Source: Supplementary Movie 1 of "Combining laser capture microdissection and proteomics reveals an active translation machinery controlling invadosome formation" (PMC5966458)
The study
The authors develop a way to cut invadosomes out of cells by laser microdissection and identify their proteins by mass spectrometry. Invadosomes are F-actin-based structures that degrade extracellular matrix. The model is NIH-3T3-Src, a Src-transformed mouse fibroblast line in which invadosomes are organised as rosettes (ring-like F-actin structures).

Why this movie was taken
It is part of the basic description of the cell model before microdissection. Living NIH-3T3-Src cells stably express Lifeact-mRuby, which labels F-actin; no treatment is mentioned. The description calls the signal red, but the file is shown in greyscale, with brighter meaning more labelled F-actin. Single panel, spinning-disk microscope, one frame per minute for 30 min (31 frames, 512 by 512 pixels). No clock or scale bar is visible in the frames supplied, and pixel size is not stated. The paper gives rosette diameters of up to 5-7 µm in this line.

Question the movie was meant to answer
How do the F-actin rosettes behave in living cells over half an hour, in number, position, size, shape and brightness?

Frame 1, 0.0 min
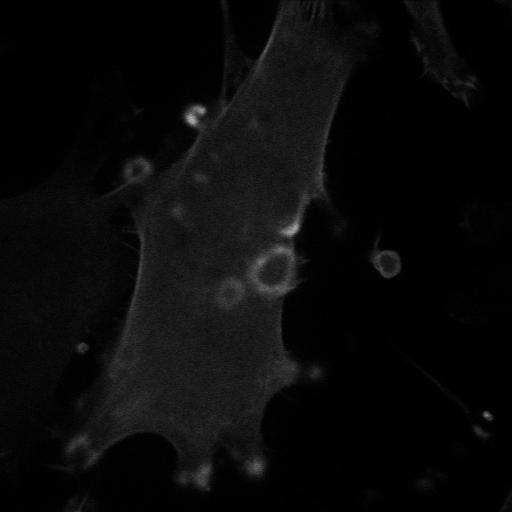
Src-transformed fibroblasts redirect much of their actin from stress fibres into invadosomes, adhesive structures on the ventral membrane that degrade matrix. From other work, active Src phosphorylates scaffolds such as Tks5 and cortactin, which recruit N-WASP and Arp2/3 to build branched F-actin; integrins anchor the structure, and proteases such as MT1-MMP are delivered there. In a rosette, many such actin units join into a ring whose filaments turn over continuously, so it can persist while its subunits are replaced, or grow, move and dissolve. Lifeact-mRuby reports F-actin here, not proteolysis, and the cells are untreated, so the movie probes spontaneous rosette dynamics.

At the start, the elongated central cell already holds rosettes that differ in size and F-actin content: a large, slightly oval one against its lateral edge, with an actin-poor core, and a smaller, fainter one just inward. A dense actin crescent lies on the same edge, possibly a partial or forming ring. Thin actin bundles line the concave margins, and few stress fibres cross the body, as expected after Src transformation. F-actin also concentrates at protrusion tips. Rings beyond this cell's outline probably belong to dimmer neighbours or thin processes. One frame cannot say which rosettes are growing or disassembling.

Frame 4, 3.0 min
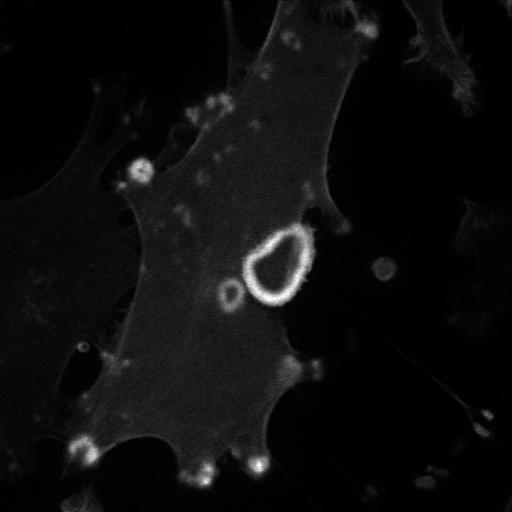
The large rosette is expanding, which implies net actin assembly around the ring. Its signal doubles in the first minute, then its long axis continues to lengthen to about 1.5 times its starting length while the actin-poor core widens. Treadmilling would explain this: in other invadosome systems, new actin units assemble at the outer rim as older ones dissolve inside, so the ring travels outward rather than thickening. Growth is uneven, pushing past the former cell edge and toward the earlier crescent, while the body-facing side becomes indented. The crescent vanished within a minute without closing into its own ring, so it probably dissolved or was absorbed.

The neighbouring small rosette gains signal but barely grows, so expansion is locally controlled. Across the cell, one peripheral ring fills toward a compact disc, while the curved cluster on the same side shrinks and dims as new puncta appear between it and the cell margin. Faint puncta emerge in the cell body, and protrusion tips brighten. Puncta also begin to sharpen in the dim neighbouring cell, so the focal plane settling onto the ventral membrane probably adds to the general brightening, but not to the sustained enlargement.

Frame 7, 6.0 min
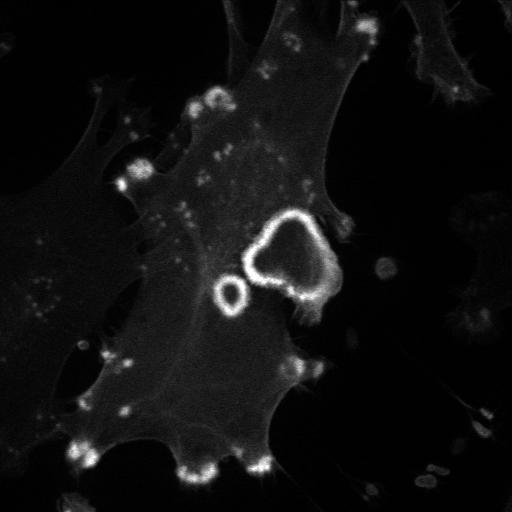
The large rosette keeps travelling outward, but mainly on its free, cell-edge side: it becomes about 1.4 times wider while the arc facing the small rosette hardly moves. The advancing arc broadens and leaves a haze of F-actin on its inner side, whereas the stationary arc stays narrow and sharp. This fits assembly at the front with delayed disassembly behind, as treadmilling would give, although a ruffling or tilted membrane could add to the haze. By 6 min a ragged protrusion extends from the ring's outer end and the adjacent rim folds inward, so advance speed varies around the ring.

The small rosette, which had brightened without growing, now widens by about a third while its signal nearly doubles, so expansion has begun there too. The puncta that appeared beside the fading peripheral cluster have joined into a small, nearly closed ring, and the cluster itself, almost gone at 4 min, has regained F-actin, so that was remodelling rather than breakdown. A ring also emerges from a diffuse patch at the lower flank, on the large rosette's side of the cell. Body puncta sharpen in this cell and in its dim neighbour together, so part of the brightening is probably the focus still settling.

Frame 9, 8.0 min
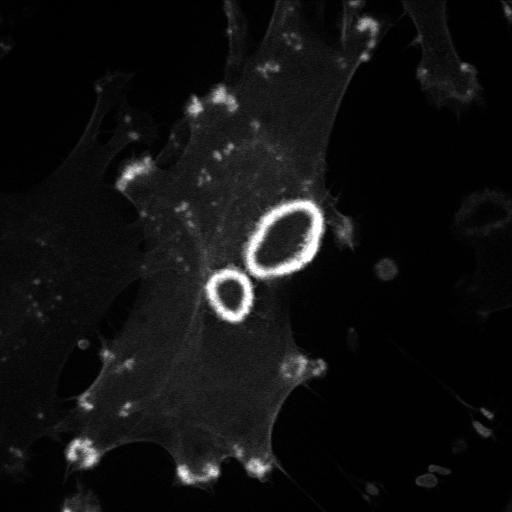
The large rosette reverses its advance: the lobe it had pushed past the cell edge is withdrawn, mostly within the first minute, along with the ragged protrusion. A lopsided, indented ring remains at 7 min, and by 8 min it has rounded into a smooth oval with a thicker, F-actin-rich band. Simple dissolution would probably have left a thinner or broken rim, so retraction with renewed assembly fits better, perhaps under actomyosin or membrane tension that smooths the contour. The earlier haze at the outer arc, which I read as treadmilling, was more likely a loosely attached or ruffling edge about to retract.

The small rosette meanwhile keeps expanding, to about 1.3 times its 6-min diameter, so one ring grows while its neighbour retracts. The two rings nearly touch without fusing. At the periphery, a disc and adjacent spot join into an edge band, a paired cluster opens into a ring, and another ring breaks into clumps, showing that assembly states interconvert within minutes.

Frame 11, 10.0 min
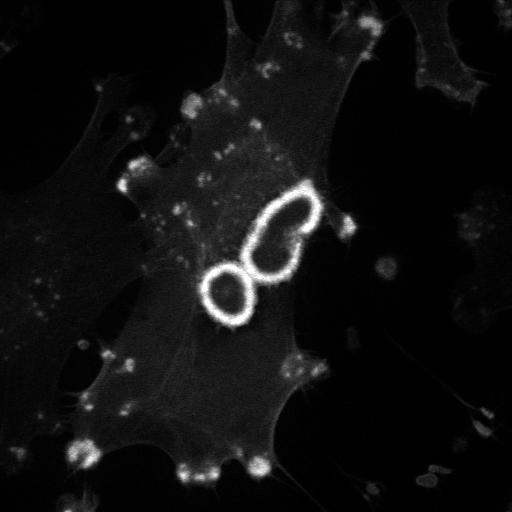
The large rosette keeps remodelling unevenly. It lengthens into a smooth ellipse by 9 min, then within a minute its cell-edge side buckles inward, while the opposite arc stays continuous. At the notch the rim is thin, with diffuse F-actin spilling into the core, so local disassembly or lost adhesion may have weakened the band there, or actomyosin tension may have folded it in. In Src-transformed NIH3T3 cells about 30% of rosettes are concave, and a myosin inhibitor lowers that share (PMC5765046), which favours a contractile contribution. The smooth oval was therefore a passing state, not a settled one. At its far end, the ring grows a point onto the site of a faint F-actin spot seen earlier, possibly incorporating it.

The small rosette expands steadily to about 1.2 times its 8-min diameter, keeping an even rim and an actin-poor core. The rosettes now touch, but both rims remain and the cores stay separate, so contact has not produced fusion.

Peripheral structures diverge too: one clump compacts into a disc while a nearby arc fades into puncta, arguing against a cell-wide change in actin assembly.

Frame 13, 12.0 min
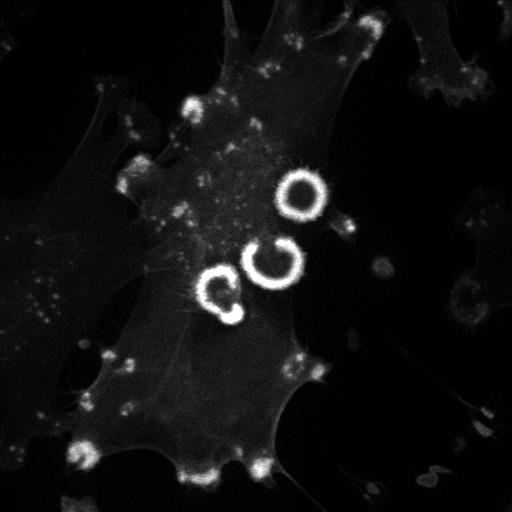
The large rosette divides in two. The notch that formed by 10 min was the start of fission: by 11 min the opposite arc is also severed at the waist, leaving two rings whose gaps face each other. Enlargement, indentation and cleavage follow the order described for rosette fission in Src-transformed NIH3T3 cells, where myosin light chain gathers on the convex side and inhibiting MLCK reduces fission (PMC5765046). Contraction therefore probably helped local disassembly cut the band. The daughters then diverge. The outer one closes within a minute into a round, F-actin-rich ring and enlarges slightly, about 1.1-fold, suggesting rapid assembly across its gap, though contraction of the arc's ends may have helped. The inner daughter instead loses the F-actin around its break, so its gap widens while the rest of its rim stays thick.

The small rosette flattens where it touches the inner daughter, then opens on that side by 12 min, leaving diffuse F-actin and a dense knob at one end. Contact may suppress assembly locally, as colliding actin waves do in other cells, but the neighbour's touching rim survives, so the effect is one-sided or the break coincidental.

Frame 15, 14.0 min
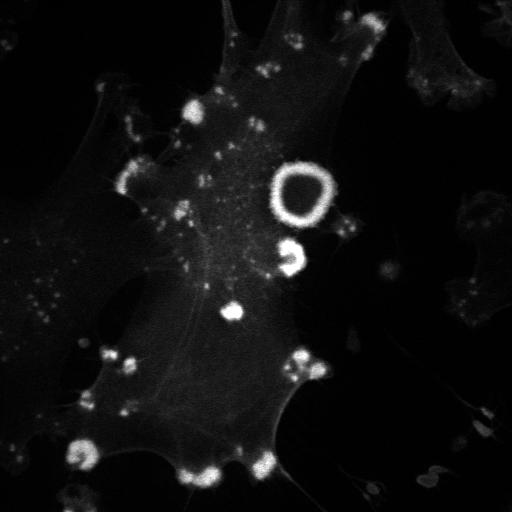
The two broken rosettes collapse while the intact outer daughter keeps expanding, so neighbouring rings in the same cytoplasm follow opposite fates. Nearly all of the small rosette's rim dissolves by 13 min, leaving faint traces and the dense knob, which persists as a compact clump. The inner daughter loses its body-facing half to a dim trail by 13 min, and its edge-side arc then shortens and curls into a thick horseshoe about half the former size. Such fast loss probably means that filament severing, for example by cofilin, outpaces Arp2/3-driven assembly; the surviving clumps may be sites where assembly persists.

The outer daughter grows about 1.25-fold, its actin-poor core widening, and its contour becomes slightly angular. Peripheral clusters also keep or gain F-actin, arguing against cell-wide actin loss or defocus. I called the contact effect one-sided, but the inner daughter's touching rim has now dissolved too, so mutual suppression is possible, though the small rosette's non-touching rim also vanished.

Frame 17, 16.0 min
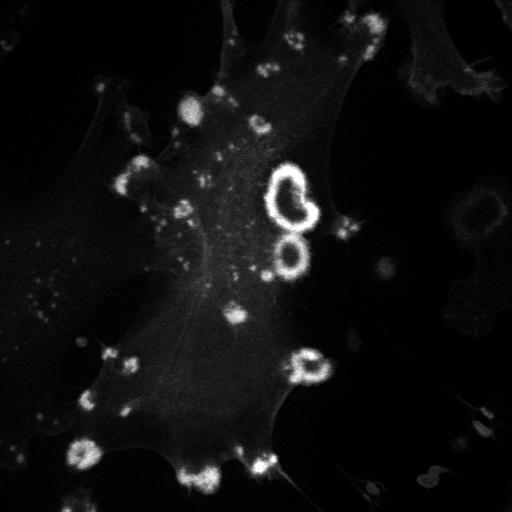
The inner daughter rebuilds itself: its horseshoe closes into a small ring by 15 min, then expands about 1.2-fold by 16 min as its actin-poor core widens and its rim evens out. What I called collapse was, for this rosette, contraction followed by re-formation; the surviving arc probably kept enough Arp2/3-driven assembly, and perhaps adhesion, to seed a new ring. The small rosette has not recovered: its remaining clump stays compact until 15 min, then loosens and loses F-actin, but it still marks the site.

The outer daughter stops expanding and buckles inward on its cell-edge side, with diffuse F-actin spilling into the core by 16 min. The parent ring showed the same notch before it divided, so edge-side weakening recurs, perhaps through membrane tension or lost adhesion, but this ring is still intact. It now meets the inner daughter with both rims preserved, so contact alone does not immediately suppress assembly.

At the lower flank, separate clumps coalesce into a dense mass by 15 min, which hollows into a ring a minute later, consistent with clearance from the centre.

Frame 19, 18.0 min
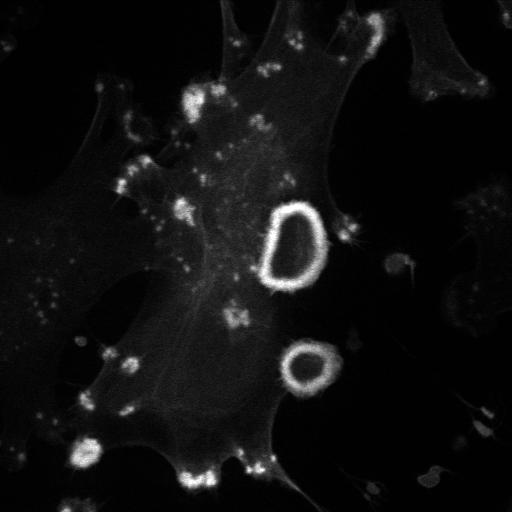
The two daughter rosettes fuse back into one. By 17 min the rims where they touched have disappeared, and their outer arcs run continuously around a shared actin-poor core. This supports mutual suppression at contact: colliding actin waves in other cells extinguish each other where they meet, and here the free ends on each side have probably joined. Contact can therefore lead to fusion, which my 10-min note had not seen.

At the same time, the outer daughter breaks at its notch, so the buckled site was again the weak point. Its far end, reduced to a hook at 17 min, dissolves by 18 min into faint puncta, while the arcs below close into a smooth ring that widens about 1.2-fold. Assembly thus persists in the joined band as the severed end is lost.

The lower-flank ring loses its clumps, evens its rim and grows about 1.5-fold in two minutes around a widening core. Meanwhile, a lower peripheral ring fills into a disc and a body ring fragments, so control remains local.

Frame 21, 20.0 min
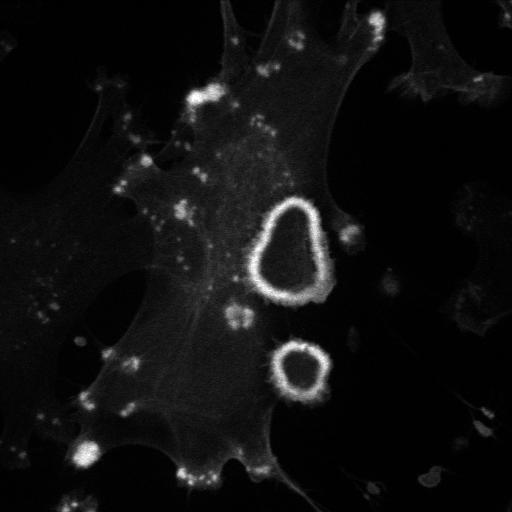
The fused rosette keeps expanding as one ring, lengthening and widening by about 1.2-fold over two minutes around a single clear core, so the fusion was stable. Growth is now directed mainly toward the cell body and the lower flank: the body-facing arc, which had hardly moved at 6 min, now advances, while the upper cell-edge arc shifts slightly inward. At 19 min the lower cell-edge rim dims beside a membrane lobe filled with diffuse F-actin, but by 20 min the rim is largely restored and only a skirt remains. Edge-side weakening therefore need not lead to breakage; local reassembly probably repaired the band.

The clump left by the small rosette, faintest at 17 min, is rebuilding in place: it regains F-actin, spreads and begins to open in the middle, so its site was still competent to assemble actin.

The lower-flank ring grows a little more, about 1.1-fold by 19 min, then holds its size and shifts bodyward, losing the diffuse F-actin on its free side. This suggests assembly on one side balanced by disassembly or retraction on the other, though cortical pulling could contribute. Elsewhere, an upper peripheral disc and its neighbouring clump join into a dense band, while the lower edge band breaks into puncta, so assembly remains locally controlled.

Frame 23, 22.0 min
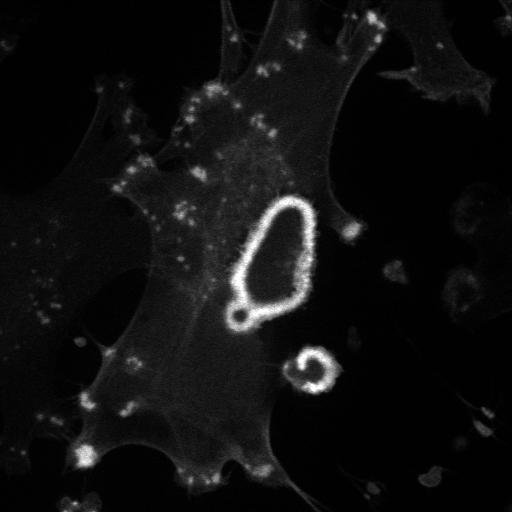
The large rosette advances bodyward and captures a newly closed ring, which is its old neighbour rebuilt. By 21 min the clump left by the small rosette, followed at the same site since 13 min, has hollowed into a small ring; a surviving remnant, perhaps with its scaffold or adhesions, therefore seeded a new rosette, as in the inner daughter. This ring stays almost fixed while the large rosette's rim reaches it by 22 min. Their F-actin bands now join, but a shared wall still separates the cores, so any suppression at contact is not yet complete. The rim also overruns a nearby punctum, perhaps incorporating it. Meanwhile the rosette's edge-side arc retracts and spills diffuse F-actin inward, so the structure is partly translocating by assembly on one side and withdrawal on the other.

The lower-flank ring, already nicked at 20 min, breaks there by 21 min, on the side facing the large rosette but without touching it, so contact is not needed for rupture. Its body-facing half then fades, leaving a thick, contracted hook whose end curls inward, as the inner daughter did before rebuilding. It has also moved away from the body, so its earlier bodyward shift was temporary.

The dense upper peripheral band disperses into an arc of puncta.

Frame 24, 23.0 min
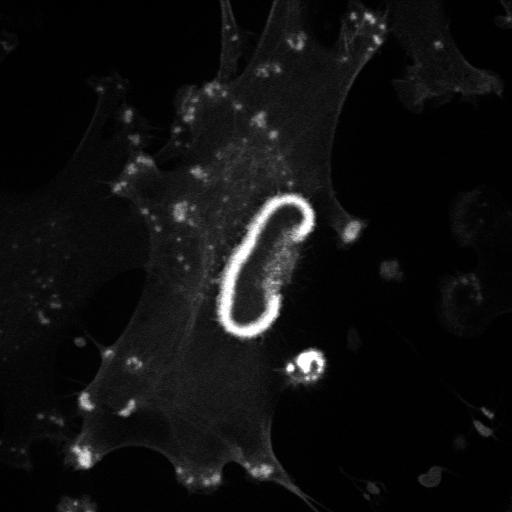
The large rosette completes its fusion with the captured ring while rupturing on the opposite side. The shared wall has dissolved and the two rims form one smooth band around a single core, a second case of suppression at contact followed by joining. The rebuilt small rosette, which broke at its first contact, is thus absorbed at its second. The body-facing arc, now including the captured ring's outer rim, advances further, so assembly there is sustained.

The edge-side arc, already diffuse at 22 min, loses its dense band over its middle third. A dim F-actin mesh spans the gap, and the lower edge-side corner withdraws sharply inward, narrowing the ring. The repair seen at 20 min therefore did not last. Lost adhesion and membrane retraction at this margin probably combine with disassembly, so the rosette is moving bodyward by losing its rear.

The lower-flank hook contracts into a dense clump with a small off-centre hole and separate puncta beside it. Unlike the inner daughter, it has not yet reopened into an even ring. An upper peripheral cluster loosens into an open loop of puncta.

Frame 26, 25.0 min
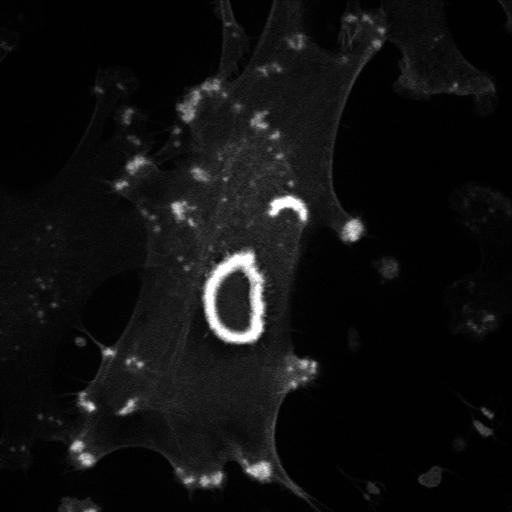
The large rosette divides a second time, and its two fragments take opposite courses. As in the first fission, weakening on the cell-edge side came first. By 24 min the F-actin mesh there has largely dissolved and the body-facing arc is severed too, leaving an open lower ring and an upper hook. The lower daughter's edge-side end curls inward and meets the other end by 25 min, closing an intact, D-shaped ring without net expansion. Local assembly and contraction of the free ends probably both helped. Its far rim has advanced bodyward, and a strip of cell now separates its flattened, spiky outer side from the margin, so the ring has left the edge rather than the edge simply retracting with it. The upper hook shortens to a thin arc, as disassembly outpaces assembly.

The lower-flank clump disperses into puncta on a small protrusion, so unlike the inner daughter and the small rosette it has not rebuilt so far. Meanwhile, upper peripheral puncta rejoin into a dense band, again arguing against cell-wide F-actin loss.

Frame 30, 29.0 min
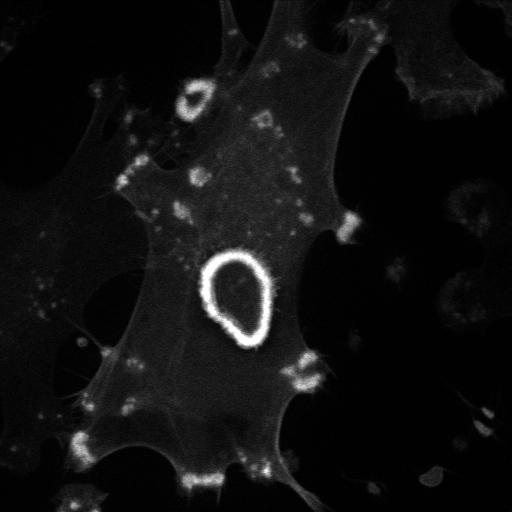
The surviving lower rosette contracts, then re-expands, without losing its closed band. By 26 min its lower, body-facing side has swung inward, squeezing the core into a narrow slot inside a thick rim. It then widens to about 1.4 times that minimum by 29 min, about a fifth beyond its 25-min width, as the core reopens and the rim thins. Outward treadmilling from a preserved actin band would explain the recovery, with tension or lost adhesion probably driving the initial squeeze. The lower, body-facing rim indents again by 29 min, so weakness is not confined to the cell-edge side. The upper hook collapses into puncta within a minute and does not recover.

Meanwhile, the upper peripheral band compacts, hollows from 27 min and has almost closed into a bright new rosette by 29 min, with a slit remaining on its free side, so rosettes can arise from clustered actin units. The lower-flank puncta also regather into dense clumps, still without a closed ring, so dispersal had not ended assembly at that site.

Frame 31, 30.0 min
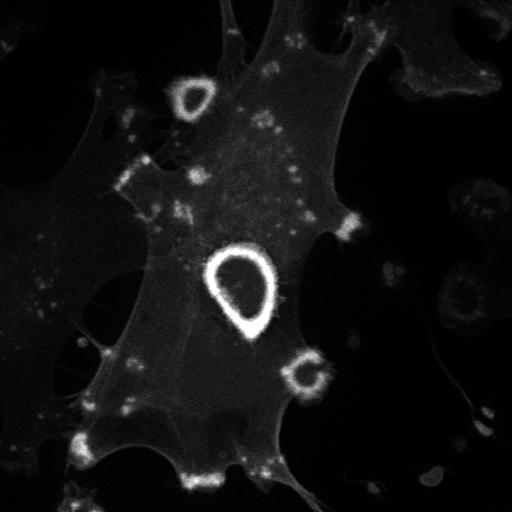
The large rosette stops expanding and shifts slightly away from the body interior as a closed ring. Its upper and cell-edge arcs advance while its lower, body-facing arc withdraws, flattening the 29-min notch and drawing the far end into an F-actin-rich point. Surrounding puncta hold position, so this is not drift. Assembly ahead and disassembly behind probably move it, with tension straightening the arc. That withdrawing arc is thinner and spills diffuse F-actin inward, as earlier rims did before breaking, but here it has not ruptured.

The lower-flank clumps join within a minute into a ring around a cleared core, open only on the free side. Dispersed puncta at this site have thus seeded a rosette again, as the small rosette's clump did by 21 min. The new upper peripheral rosette closes its last gap, widens its core and evens its rim without becoming brighter, suggesting redistribution and outward turnover rather than simple accumulation.

Across the half hour, rosettes expanded, divided, fused, dissolved and rebuilt largely independently within shared cytoplasm. Whether matrix degradation follows these changes was not measured.

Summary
Src-transformed fibroblasts build rosettes from branched F-actin that, from other work, Arp2/3 assembles on Src-phosphorylated scaffolds. Net growth, translocation or loss depends on the balance of assembly and disassembly around each ring, probably modified by adhesion and actomyosin tension. Here the large edge rosette expanded from 0 to 6 min, retracted and rounded by 8 min, notched by 10 min and divided by 11 min. The small neighbouring rosette opened by 12 min and shrank to a clump by 14 min, while the inner daughter contracted, rebuilt by 16 min and fused with the outer daughter by 17-18 min. The clump re-formed a ring in place by 21 min, and the fused rosette, growing bodyward, absorbed it by 23 min while losing its own edge-side band. It divided again by 24 min; the lower daughter closed by 25 min, contracted, re-expanded and shifted as a closed ring by 30 min. Peripheral clumps meanwhile became discs, rings or puncta on their own schedules, so control was largely local within shared cytoplasm.

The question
The movie answers this clearly for number, position and shape, and partly for size and brightness. Rosette number changes by division (10-11, 23-24 min), fusion (16-17, 21-23 min), dissolution (12-14 min) and formation or re-formation (15-16, 21, 27-30 min). Rosettes shift bodyward or edgeward over minutes, and their outlines pass between round, elongated, notched, open and closed. The large rosette reached about 2.7 times its starting length by 23 min, then became smaller after dividing; without a scale bar, micrometres cannot be given. Brightness is least certain: structures in this cell and its neighbour brightened together over the first 6 min, so focus probably contributed, and the brightest rims saturate from then on. One main cell was followed.

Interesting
First, edge-side weakening preceded both divisions (10-11, 23-24 min) and the daughter's break (16-17 min). Published fission in Src-transformed NIH3T3 cells also passes through a concave ring, with myosin on the convex side; there the convex spikes mostly faced the plasma membrane, whereas these notches faced the cell edge, and the median interval between fissions was 78 min against about 13 min here (PMC5765046). Low adhesion or contraction could explain the fragile margin; the cause is uncertain, since a weak rim was repaired at 20 min and the lower-flank ring broke elsewhere. Imaging myosin light chain and paxillin with Lifeact, with MLCK inhibition, would test it.

Second, touching rims vanished and their free ends joined in two fusions (16-17, 21-23 min), but an earlier contact ended in breakage (10-14 min). Mutual extinction, as actin waves on fibroblasts show (PMC4289068), is plausible; I am moderately confident. Faster imaging of Arp2/3 and cofilin at contacts would show whether assembly stops first.

Third, broken rosettes rebuilt where a remnant stayed: the inner daughter by 15 min, the small rosette by 21 min, and the lower-flank site, which made rings at 16 and 30 min after a faint one near 5 min. This suggests scaffold or adhesion memory, with moderate confidence; the upper hook did not rebuild. Tracking Tks5 there between rings, on fluorescent gelatin, would test persistence and show when degradation occurs.

